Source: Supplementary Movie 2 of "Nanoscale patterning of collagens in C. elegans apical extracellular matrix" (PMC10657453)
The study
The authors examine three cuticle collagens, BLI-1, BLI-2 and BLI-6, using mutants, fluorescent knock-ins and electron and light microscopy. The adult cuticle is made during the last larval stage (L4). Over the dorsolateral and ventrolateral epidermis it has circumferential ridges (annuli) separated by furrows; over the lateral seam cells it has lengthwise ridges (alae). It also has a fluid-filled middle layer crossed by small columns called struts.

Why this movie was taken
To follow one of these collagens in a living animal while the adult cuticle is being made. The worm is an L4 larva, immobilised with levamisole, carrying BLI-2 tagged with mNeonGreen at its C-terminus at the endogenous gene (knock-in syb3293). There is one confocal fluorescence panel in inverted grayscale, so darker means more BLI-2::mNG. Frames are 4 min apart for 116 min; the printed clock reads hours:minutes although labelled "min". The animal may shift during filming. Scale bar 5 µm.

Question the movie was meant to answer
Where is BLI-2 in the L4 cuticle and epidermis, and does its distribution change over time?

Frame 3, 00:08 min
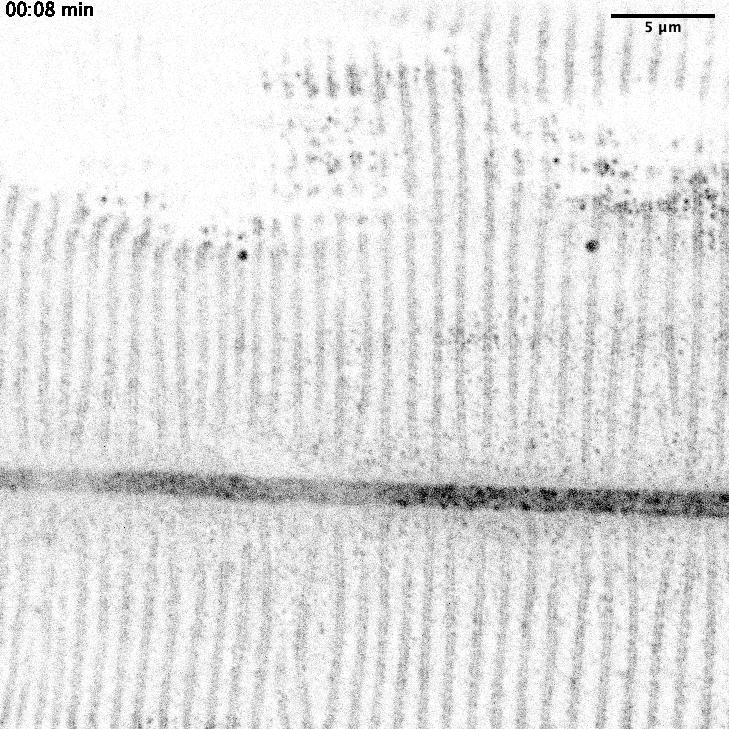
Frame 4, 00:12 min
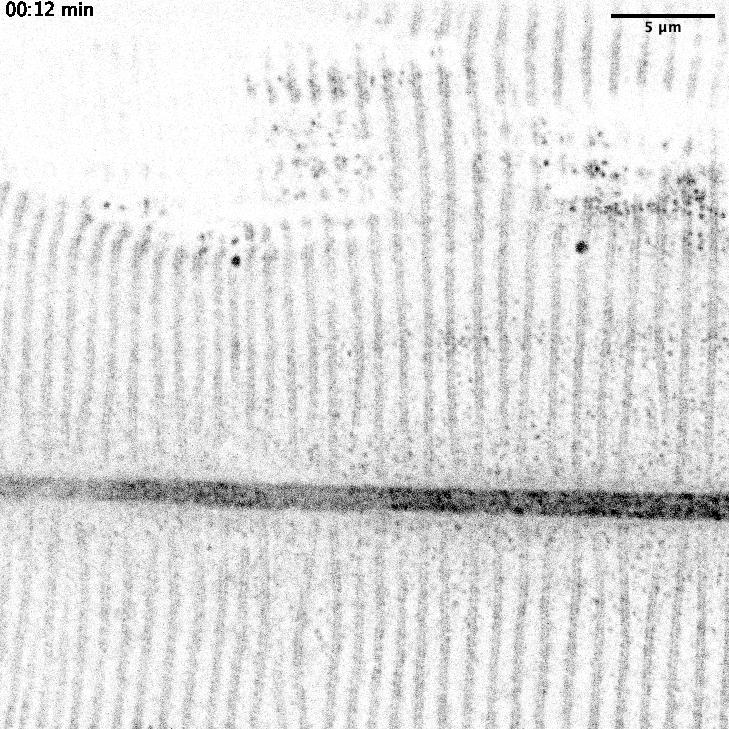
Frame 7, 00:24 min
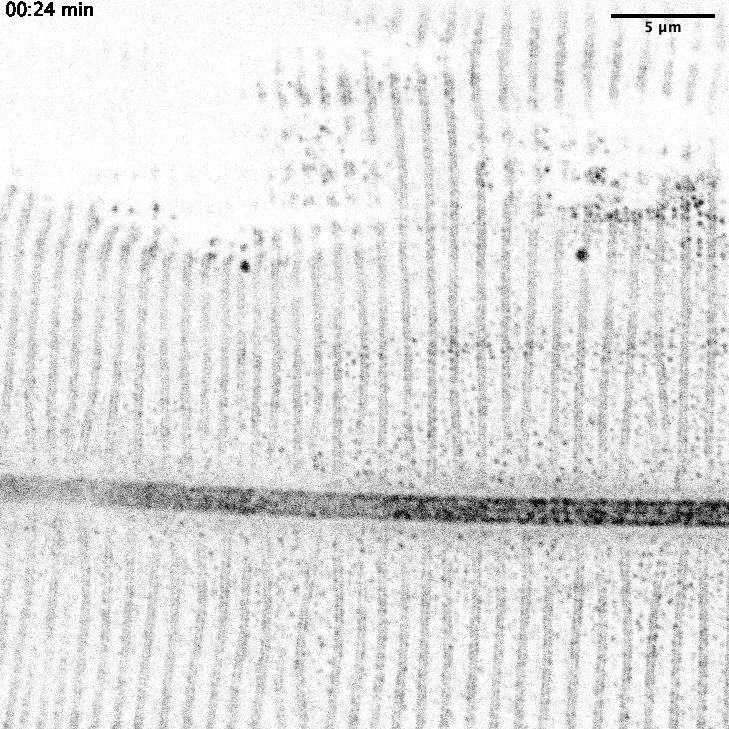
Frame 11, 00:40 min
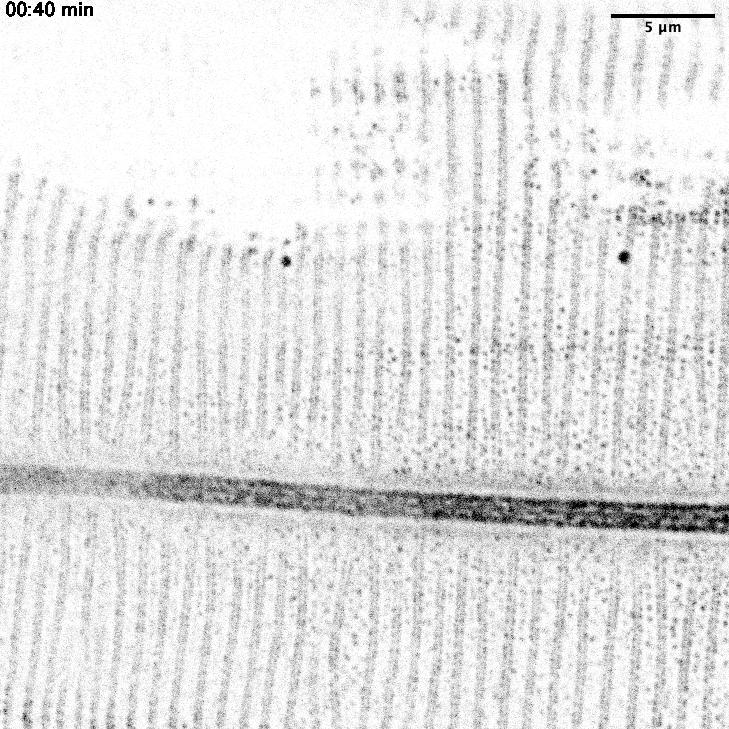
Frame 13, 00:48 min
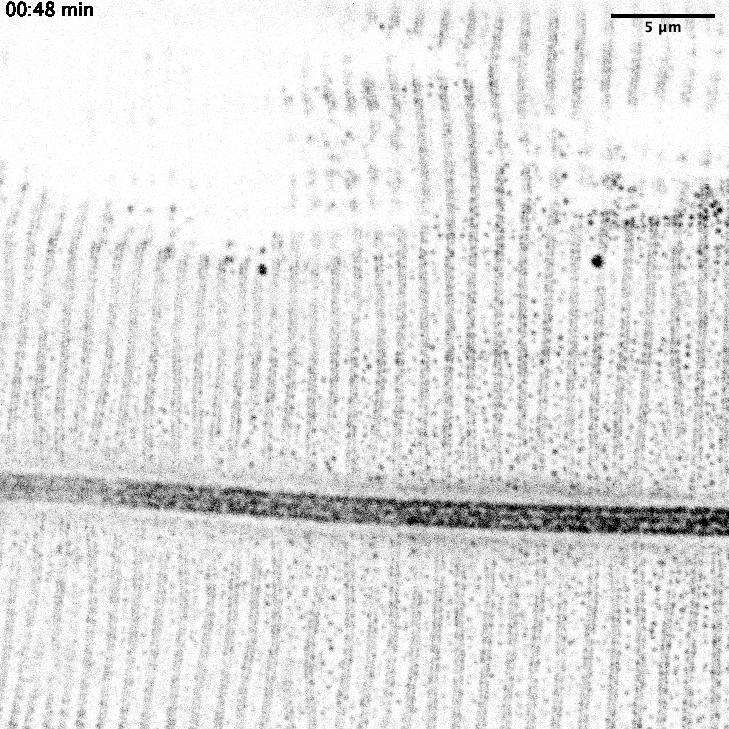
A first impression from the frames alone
Two assembly routes in sequence: isolated puncta nucleate between stripes first, and the stripes resolve into paired rows later. Seen: discrete puncta appear between stripes from about 00:08 and become a loose mid-space row, while the stripes stay diffuse. Only from about 00:52-01:08 do stripes show two lines of grains about 0.3 µm apart with a paling core. Established in the notes: adults have furrow-flanking strut rows and a more variable intermediate row. Inference: the variable row may be built first by nucleation on sparse collagen, while the regular flanking rows form later by condensation of a dense precursor stripe. This would explain why one row is irregular and the other ordered.

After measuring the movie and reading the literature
Two ways of building worm skin struts
In one worm building its adult skin, collagen dots form in the pale spaces while broad collagen stripes split into two dotted rows, as the source paper already describes, but a strict order with the dots first does not survive changes in how it is measured.

The worm's adult cuticle is propped by struts, small columns of BLI collagens. The first reader proposed two assembly routes in sequence: dots nucleating between stripes first, and stripes resolving into paired rows later.

What counts against the sequence comes first. I measured structure that recurs between consecutive frames, nulled by shifts along the stripes. Judged at half-rise against the last frames, the spaces lead in 7 of 8 tiles by more than one frame. Ending the analysis at 92 or 72 min leaves 4 of 8, and quarter-rise ending at 72 min leaves 2 of 8 with stripes leading in 3. On a fixed scale the stripes are grainy first in 8 of 8, and injected puncta show similar sensitivity in both zones. The BLI-1 movie has no consistent order. Only three neighbouring upper tiles keep a half-rise lead under every scoring, and this is one animal.

The two parts themselves are real. Puncta appear in pale spaces, beginning at 14 to 58 min by region. Stripes that start single become doublets, clearly in 7 of 8 tiles by the end, at lower right from about 24-28 min and not 52. Isolated puncta keep a width of 0.22-0.25 µm, so sharper focus is unlikely to be the cause. The paling core is regional: it falls on the right and is flat at lower left. The early stripe texture could be patchy band or crowded young struts; this resolution cannot tell.

The paper already has the two routes. It says flanking bands condense into puncta, that the two rows may form by different processes and, citing this movie, that BLI-2 central puncta arise from a diffuse pool and not a band. Figure 4b shows the sequence and Figure 4d labels a BLI-1 central punctum later-forming. Figure 6e supports the separation: without BLI-1, BLI-2 stays in faint bands yet forms sparse central puncta. Supplementary Figure 4 shows possible nascent struts in both places at one stage. A BLI-2 row order was not found there, nor a separate account in other papers.

My reading is overlapping, locally timed condensation from two pools, with isolated dots easier to see and flanking rows gaining contrast for longer. The visibility part is inference. Whether stripe collagen moves into the rows needs photoconversion, and whether route explains the irregular central row is untested; the paper suggests annulus width. A central-first programme stays possible at about one in ten.

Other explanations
A. Central-first programme for BLI-2. For: 7 of 8 tiles at half-rise with the full end point; three upper tiles under most scorings. Against: 4 of 8 at half-rise when cut; 1-2 of 8 at quarter-rise when cut at 72 min; 0 of 8 by absolute threshold; no consistent order in BLI-1; Fig. 4d labels a BLI-1 central punctum later-forming; one animal. 0.1.
B. Focus change unmasking paired rows. For: one plane was selected from each z-stack. Against: mid puncta width constant. A small height difference between furrow and annulus is not excluded. 0.05-0.1.
C. New secretion rather than redistribution makes the flanking rows. For: lower-left shoulders brighten with a flat core. Against: core falls in lower and upper right. Needs photoconversion; bleaching and display scaling unknown; compatible with the main account. Undecided.
D. Central irregularity reflects annulus width or local supply, not route. The paper links variability to annulus width and says larger puncta are farther apart. Not tested here; at least as likely as the reader's causal claim.

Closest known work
Nearest: PMC10657453 (opened; source): same two modes and the same band-to-doublet-to-puncta sequence. What is left: per-region timing in Movie 2 and the finding that row order is not robust.
PMC11304992 (opened at 'strut'): review citing the source; no row order in passages read.
PMC13225626 (opened at 'strut'): furrow collagens needed for strut placement, phase separation mentioned, citing the source; no time course in the passage.
PMC9401183 (opened at keywords): alae patterning, a different structure.
PMC11529277, PMC10538796 (abstracts only): epicuticlins in struts; collagen secretion in the first cuticle.

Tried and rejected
Single-frame spot counts: threshold too low, 5-7 false or unresolved 'spots' per µm² in stripes at time 0 and recovery near 1, so uninformative. Covariance without baseline subtraction: mid earlier in 10 of 10 main tiles, flank earlier in most BLI-1 tiles at half-rise; not relied on because early stripe texture inflates the flank signal. Covariance in a check used a null that was not stripe-matched; only its dips are used. My first draft gave weight to mid-first in 8 of 8 tiles; the end-point and amplitude tests weakened it, and one of the 8 was within a frame. Up to 13% of pixels are clipped white and scaling is unknown, so absolute intensities are weak evidence. Photoconversion and a furrow marker could not be tested.

